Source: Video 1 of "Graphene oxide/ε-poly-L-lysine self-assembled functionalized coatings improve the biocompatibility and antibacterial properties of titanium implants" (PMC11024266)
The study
The authors coat titanium sheets, intended as dental implant material, with 10, 20 or 30 layers of graphene oxide, either alone (G/G) or alternating with ε-poly-L-lysine (P/G). As part of the safety tests, wild-type AB zebrafish embryos are placed directly on the sheets from 6 hours post-fertilization (hpf) and their development is followed.

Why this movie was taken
The file has no caption and the text does not cite it. It most likely belongs to the 120 hpf examination, in which heart rate, body length and body form were recorded under 0.1% tricaine anaesthesia. The age and the treatment group (control, or which coating) are not stated. One whole larva is seen in a single transmitted-light view, with no fluorescent marker; dark and yellowish areas are not a reporter signal. There is no printed clock or scale bar, and the frame interval is not given.
Question the movie was probably meant to answer: what are the heartbeat and general body form of a larva in this test, for comparison between groups?

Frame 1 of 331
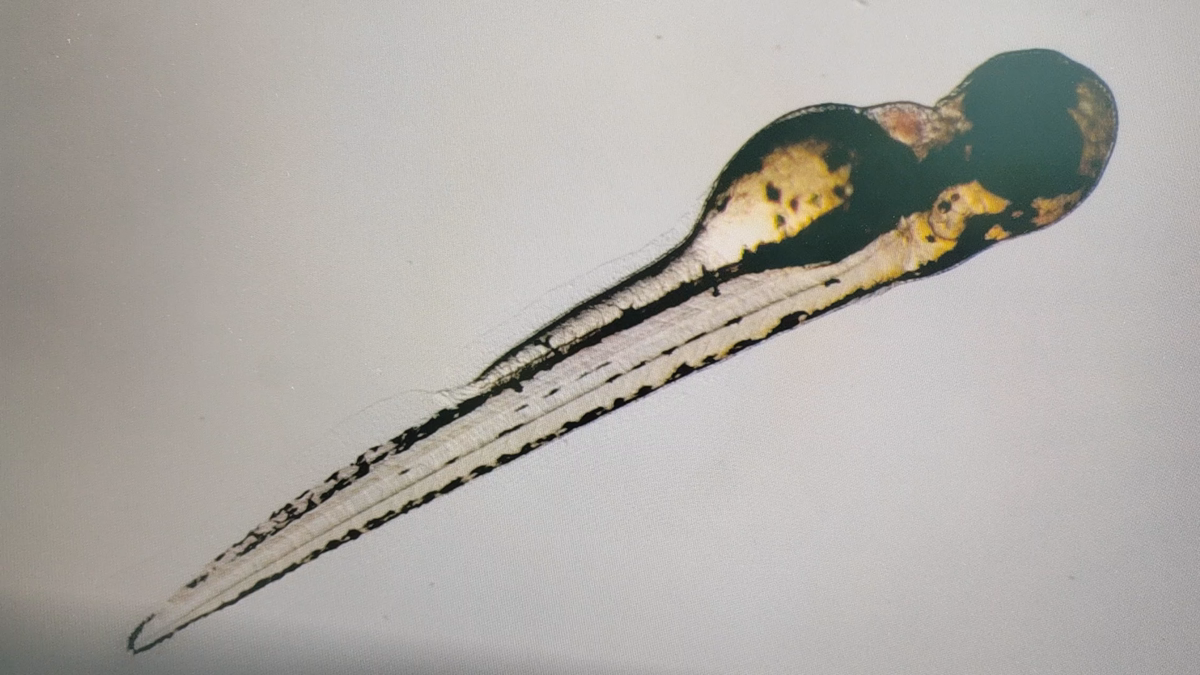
A zebrafish larva lies on its side, probably stilled by tricaine, which at usual doses blocks mainly neural sodium channels and does not directly paralyse muscle (PMC4121177). Its heart, between yolk and head, has one atrium and one ventricle: pacemaker cells start each beat at the venous inflow, the atrium fills the ventricle, and the ventricle drives blood to the gills and body. Red cells, visible by their haemoglobin, fill the part of the heart toward the belly. A single frame cannot show beating. In other work, selenium-modified graphene oxide at high doses slowed the heart and caused pericardial oedema and body curvature (PMC12756035), so rhythm and form are natural readouts.

Body form looks largely normal here: the trunk is straight, chevron-shaped muscle segments flank the notochord, the ear holds two otoliths, and the space around the heart is not obviously ballooned. Melanophores have settled into dorsal, lateral and ventral stripes, and pale pigment over head and back fits xanthophores. The yolk, however, is still bulky and no inflated swim bladder is evident. That suggests a larva nearer three days than 120 hpf, or delayed yolk use; one animal of unknown group cannot separate these.

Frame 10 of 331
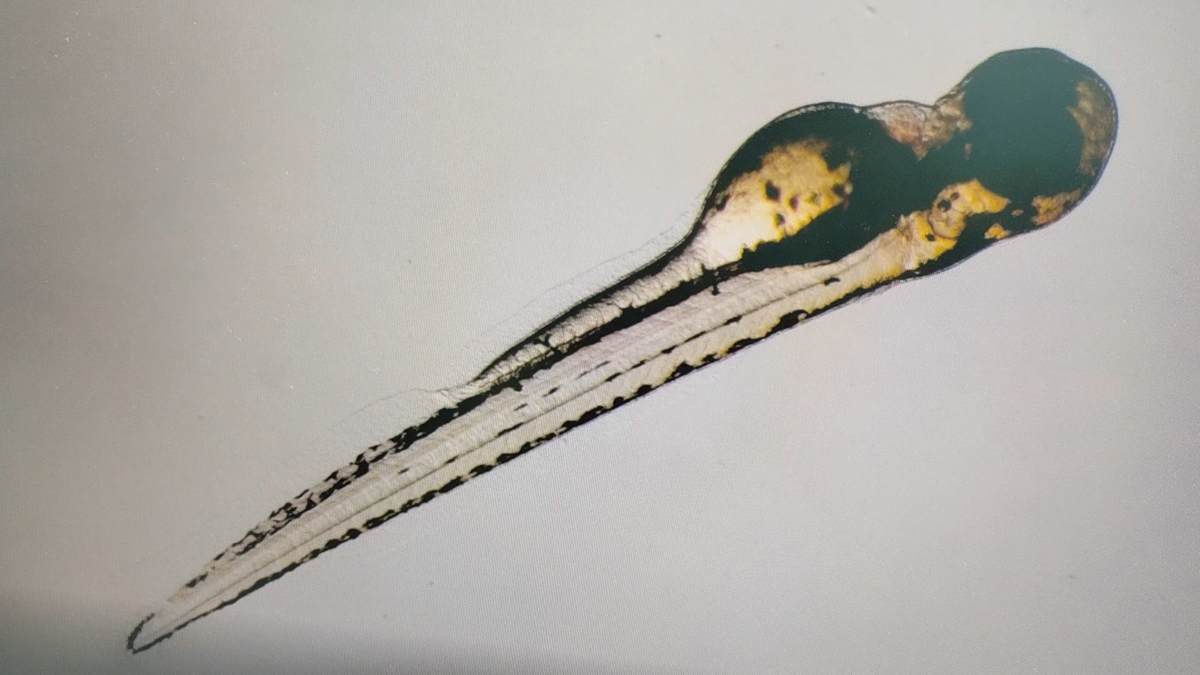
The heart is probably beating. Red cells fill its outer region, toward the belly, for the first two frames; at frame 3 that region is pale and only a weak pocket of blood remains deeper, beside the yolk. The neighbouring yolk, ear and trunk hold still, so blood has moved within or out of the heart: calcium entering the cardiomyocytes triggers contraction, and valves limit backflow. The heart then looks identical from frame 3 to 10, while the whole view drifts and a fine grid overlies everything. A beating heart would not stop so completely between one-frame jumps, so the movie was probably filmed from a monitor that renews its picture only now and then. Each jump then compares two separate moments of the beat, not the speed of a contraction.

The trunk and tail do not twitch, as expected if tricaine has silenced the nerves that drive skeletal muscle. The heart can keep going because its pacemaker rhythm needs no nerve input. Reports on tricaine and heart rate differ: one found only a marginal effect in larvae (PMC8996001).

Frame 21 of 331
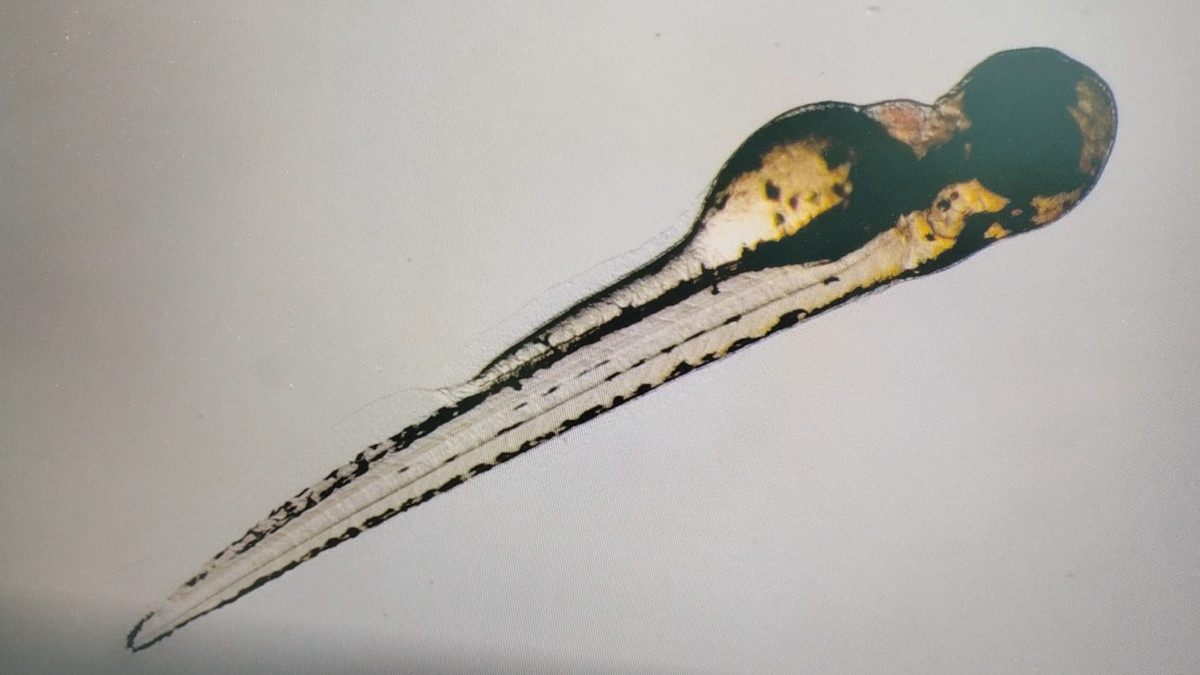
The heart has refilled, which strengthens the case for beating. The outer region stays pale, with blood only in the weak deeper pocket, until the monitor renews at frame 15; red cells then fill the broad outer region toward the belly, and that picture is held to frame 21. Since the heart also started the movie in this state, it has now been seen full, emptied and full again, a reversal expected from contraction and relaxation but not from blood simply pooling.

The filled region is probably the ventricle, which in larvae generally lies nearer the belly than the atrium; it would fill while its muscle relaxes and calcium is pumped back into stores. The chamber boundary is still unclear. One return cannot establish regularity, and the held pictures do not show how long the heart stayed full.

The yolk, muscle segments and pigment cells beside the heart stay in place, so body movement does not explain the change.

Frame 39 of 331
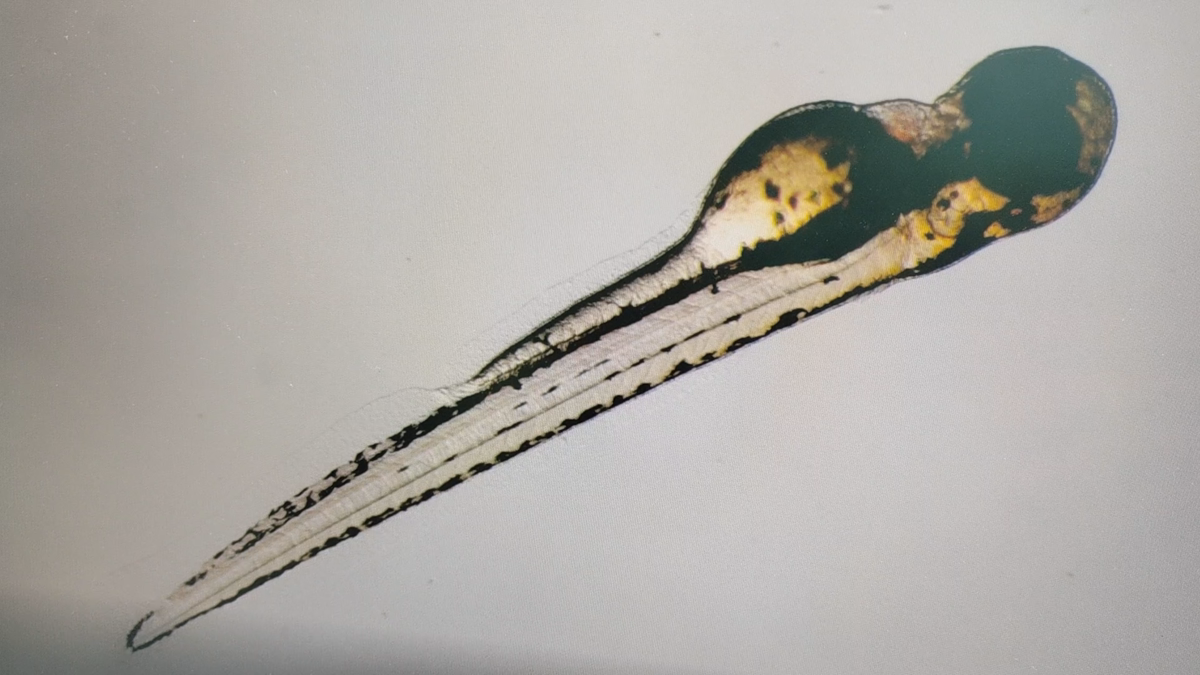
The heart shifts its blood within the organ. Red cells fill the outer region toward the belly up to frame 24; from 25 that region is pale and a compact, strong pocket of blood lies deeper, beside the yolk. In the next picture, from 38, the pocket is weaker and the outer region still pale. One region empty while its neighbour is full is what two chambers working out of phase would produce: ventricular muscle shortens and ejects its blood while the relaxed atrium collects venous return behind a closed valve.

The heart therefore probably shows both chambers here, the outer region ventricle and the deeper pocket atrium. No wall or valve is resolved. Only three moments of the beat are seen, so neither their order within one beat nor the regularity can be read.

The yolk and trunk stay still, so contraction explains the shift better than body movement.

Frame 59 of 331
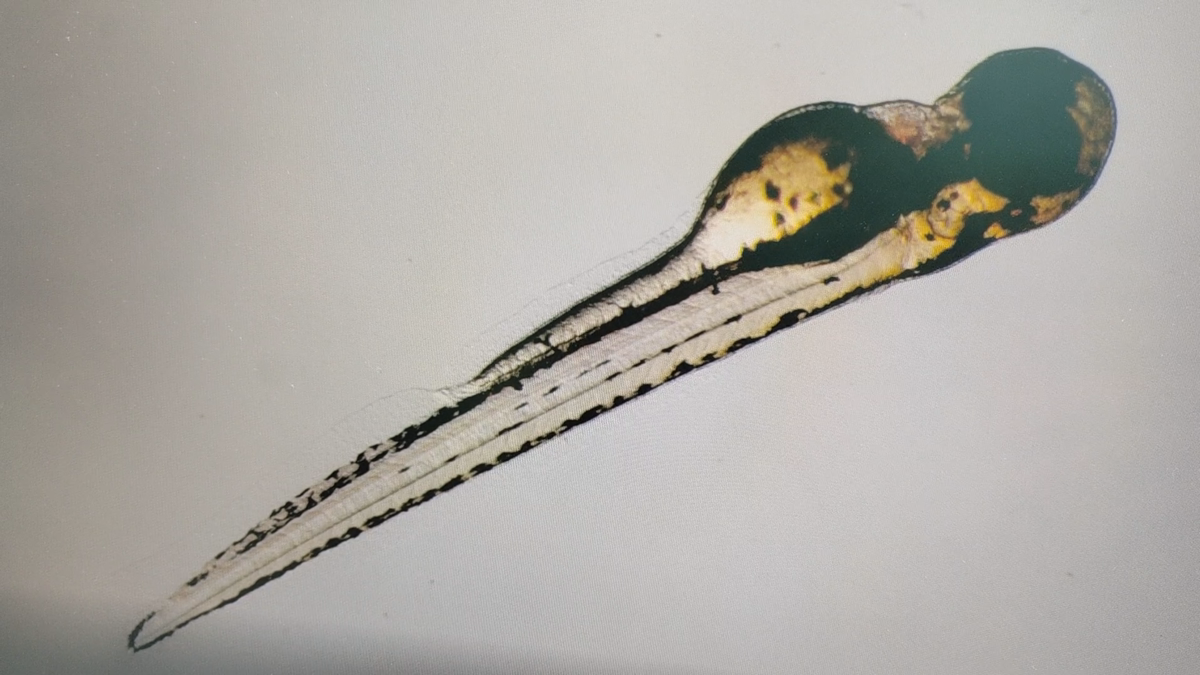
The heart again passes from emptied to filled to emptied in its outer region. Red cells lie weakly in the deeper pocket up to frame 47, fill the region toward the belly from 48, and from 58 are back in a deeper pocket beside the yolk, with the outer part pale. This return makes repeated contraction the best explanation. In the filled picture the deep edge beside the yolk is clear of blood, which supports two chambers trading their contents: the atrium has passed its blood on, and the ventricle will eject it toward the gills.

The apparent ten-frame filled state is one held picture between monitor renewals. It says nothing about how long the ventricle stays relaxed or how fast it ejects. Frames 47 and 57 look like faint mixtures of two pictures, as expected when a camera catches a screen while it renews.

No valve or boundary is visible, and the yolk, trunk and body form do not change.

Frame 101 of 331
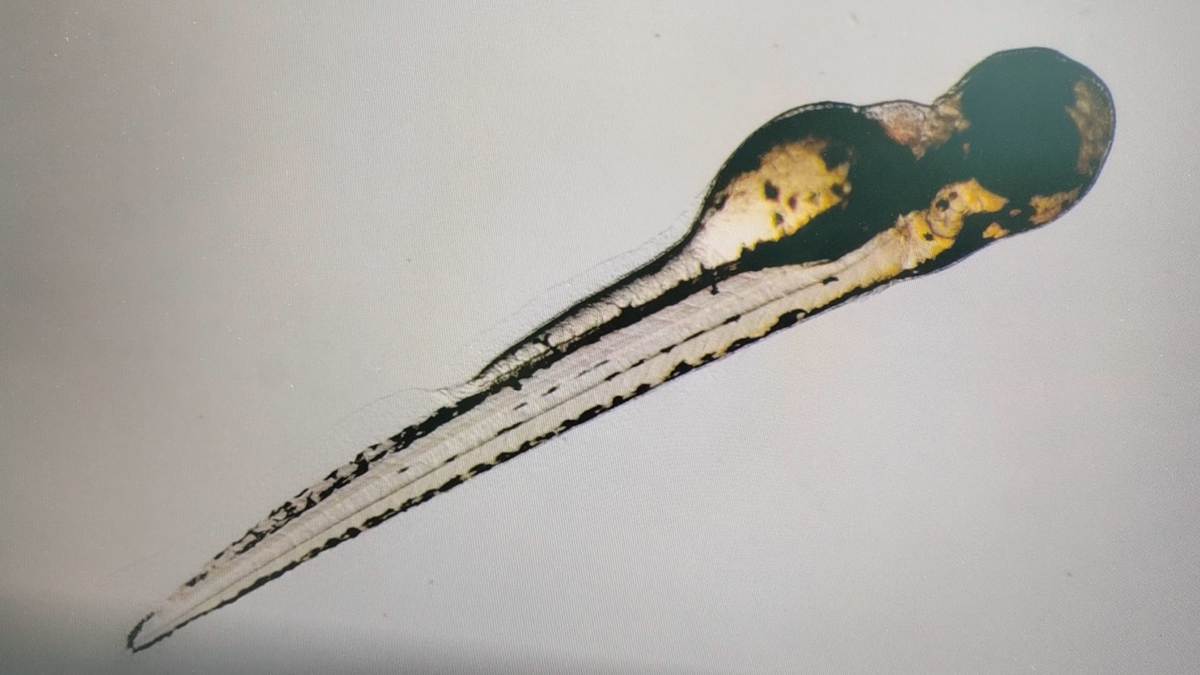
The heart keeps cycling, seen here at four moments. Red cells lie in the deeper pocket up to frame 69, spread as a paler, broad patch over both regions from 70, fill the outer region strongly from 83, and from 93 are again in a weaker, deeper pocket with the outer part pale. Relaxed chambers taking in venous blood and then ejecting it would produce this, and the return shows that the pacemaker is still driving contraction.

The paler patch is probably the ventricle caught partly filled, not a beat of smaller volume, because each renewal of the monitor catches the heart at another point of its cycle. The pictures are about 11 frames apart, so neighbouring ones may come from different beats and the number of beats cannot be counted from them.

The region around the heart does not swell and the trunk stays straight and still, so no oedema or bending develops here.

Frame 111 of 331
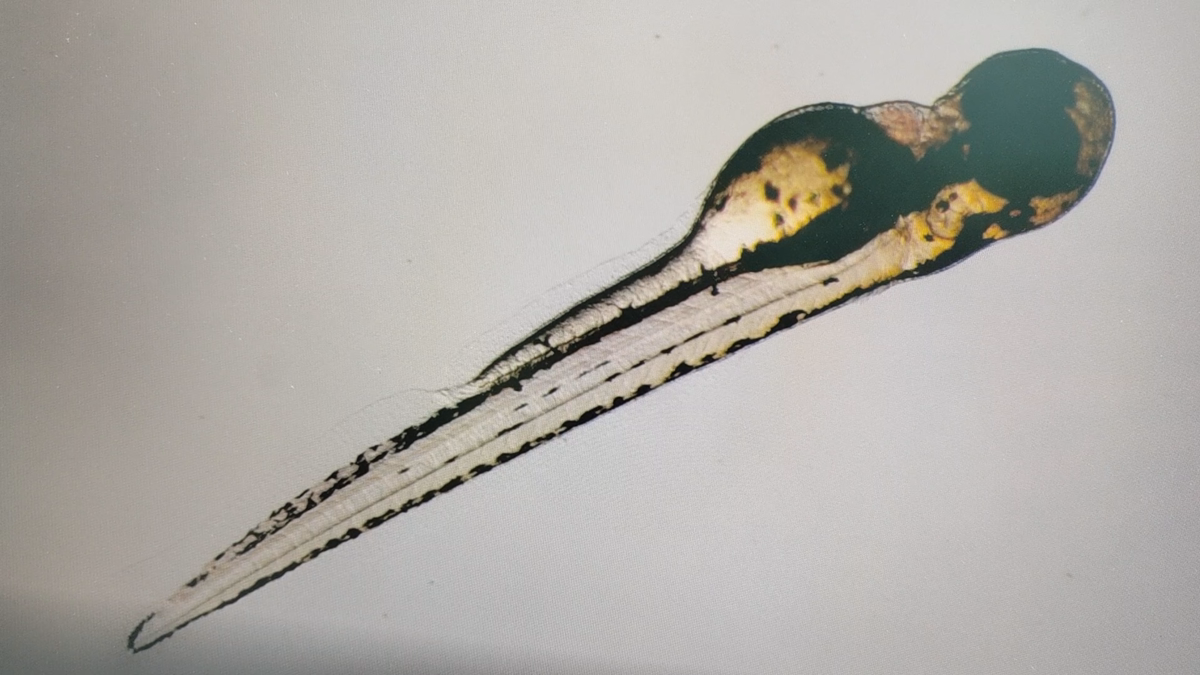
The heart's outer region is seen refilled once. Red cells lie in the weaker, deeper pocket with the belly side pale up to frame 102; at 103 the next picture shows them spread through a broad patch over both regions, and this is held unchanged to 111. It fits a relaxing ventricle: cardiomyocytes pump calcium back into their stores, the wall slackens, and blood enters from the atrium through the open valve. Neither valve nor chamber wall is resolved, so which chamber fills remains an inference.

The filling arrives in a single step, so it does not show how gradually the chamber fills. Two moments of the beat are compared here, possibly from different beats, and no emptying follows.

The yolk, trunk and pigment pattern hold still, so local blood movement remains the best explanation.

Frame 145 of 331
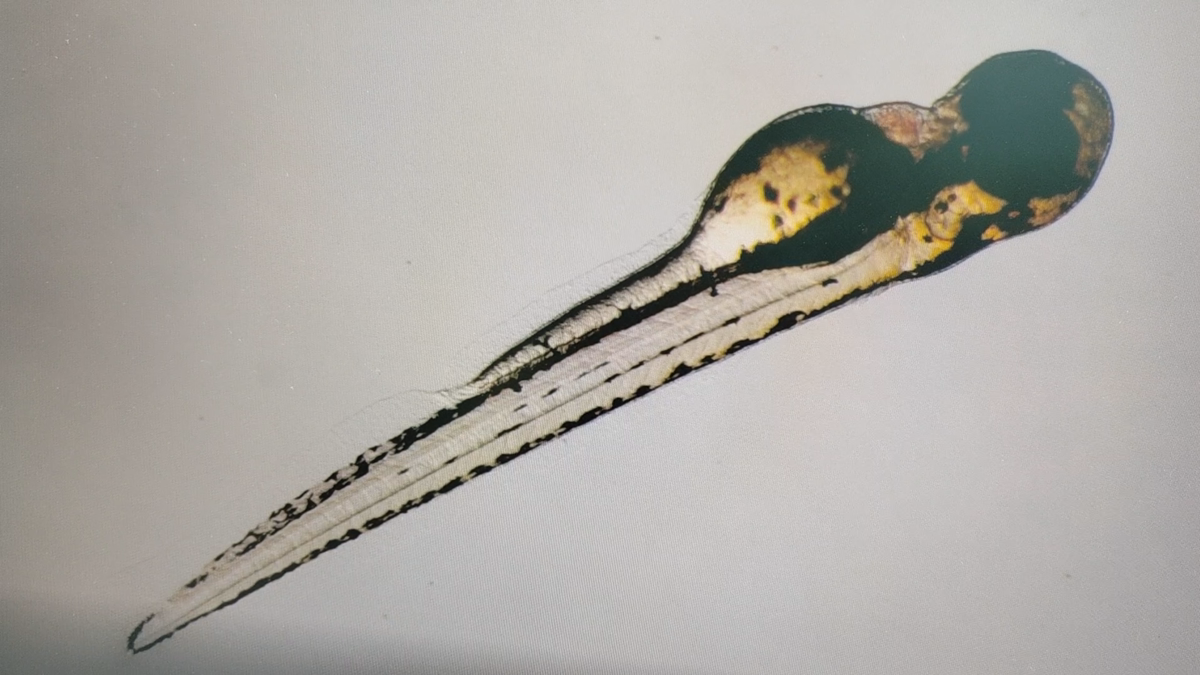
The heart is caught filled, emptied and filled again. Red cells spread over both regions at first, then concentrate strongly from frame 115. From 125 the region toward the belly is pale and a weaker, deeper pocket remains; from 138 a broad outer patch is back and lasts to 145. Contracting cardiomyocytes would expel the blood, and relaxation with continuing venous return would restore it, so the pump is probably being resupplied rather than draining. Flow in the trunk vessels is not resolved, so I cannot confirm circulation there.

Other work reports about 197 beats per minute in unanaesthetised zebrafish embryos at 28 °C (PMC7005164). At an assumed 30 frames per second that is a beat every nine frames, shorter than the gap between monitor renewals. The apparent slowness is therefore not evidence of a slow heart.

The area around the heart does not swell, and the trunk shows no twitch, consistent with anaesthesia sparing the heart's own pacemaker.

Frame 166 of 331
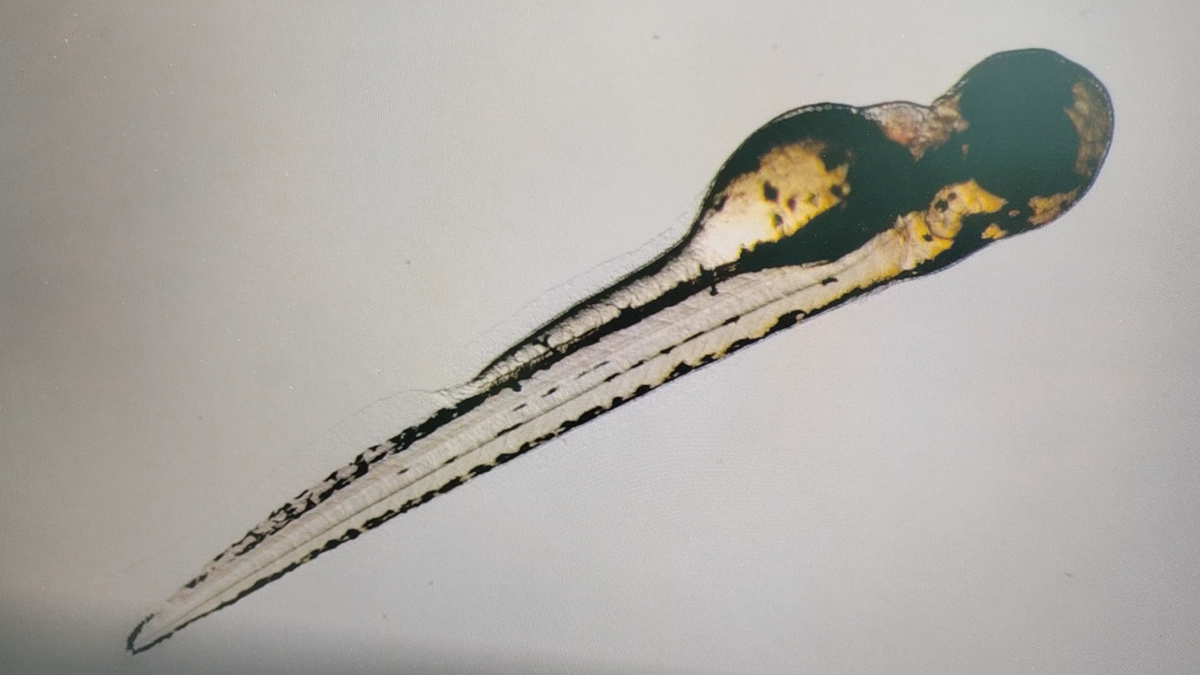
The heart shows an out-of-phase exchange between two regions, the best evidence so far for two chambers. Red cells fill the region toward the belly up to frame 149. From 150 that part is pale and the pocket beside the yolk is compact and denser with blood than in any earlier picture. From 163 the pocket is weaker and somewhat broader, while the outer region stays pale. Probably the ventricle has ejected while the relaxed atrium collected venous blood behind a closed valve, and the atrium is seen less full in the third picture. Neither the valve nor the chamber walls are visible, so this remains an inference.

These are three separate moments, not a followed beat. The 13-frame hold of the dense pocket is the monitor standing still, and no cycle length can be taken from it.

The yolk, trunk and space around the heart do not visibly change.

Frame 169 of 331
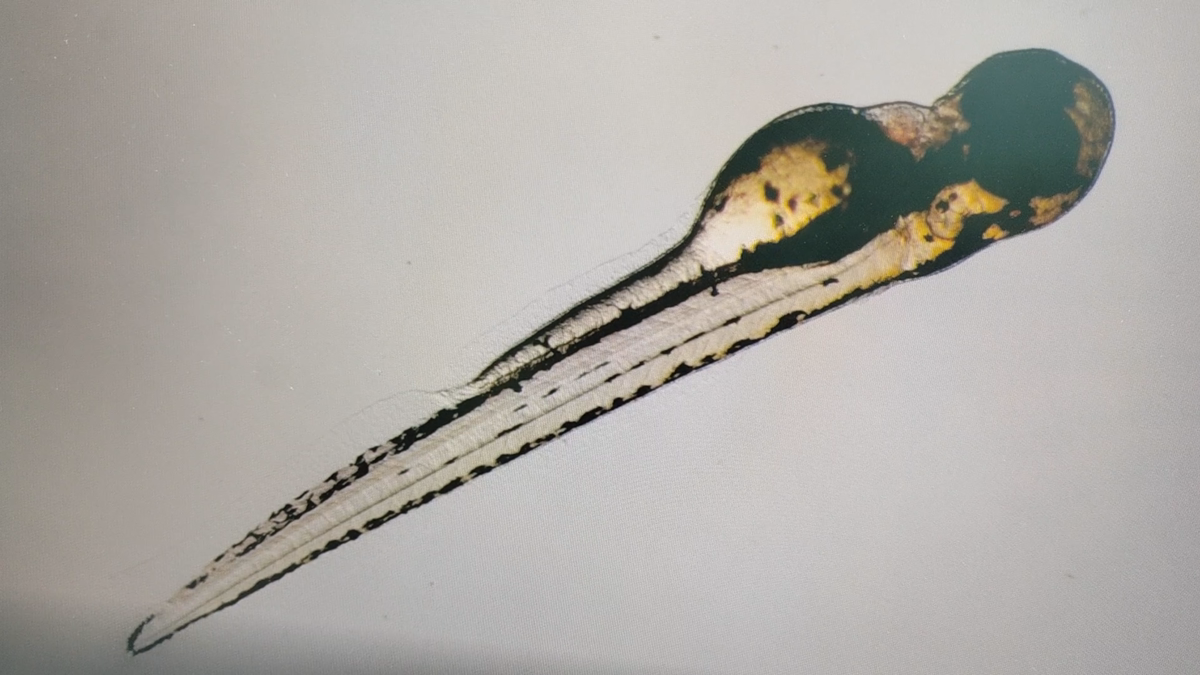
The heart does not visibly change across these four frames, because the monitor still holds the picture that appeared at 163. The outer region toward the belly is pale and a moderate pocket of blood lies beside the yolk. This is probably an emptied ventricle with the atrium part-filled, although the valve and chamber walls remain unresolved.

The stillness is no sign of a pause or of a long phase of the beat, since the real heart may have moved on unseen. The yolk, trunk and space around the heart do not visibly change either.

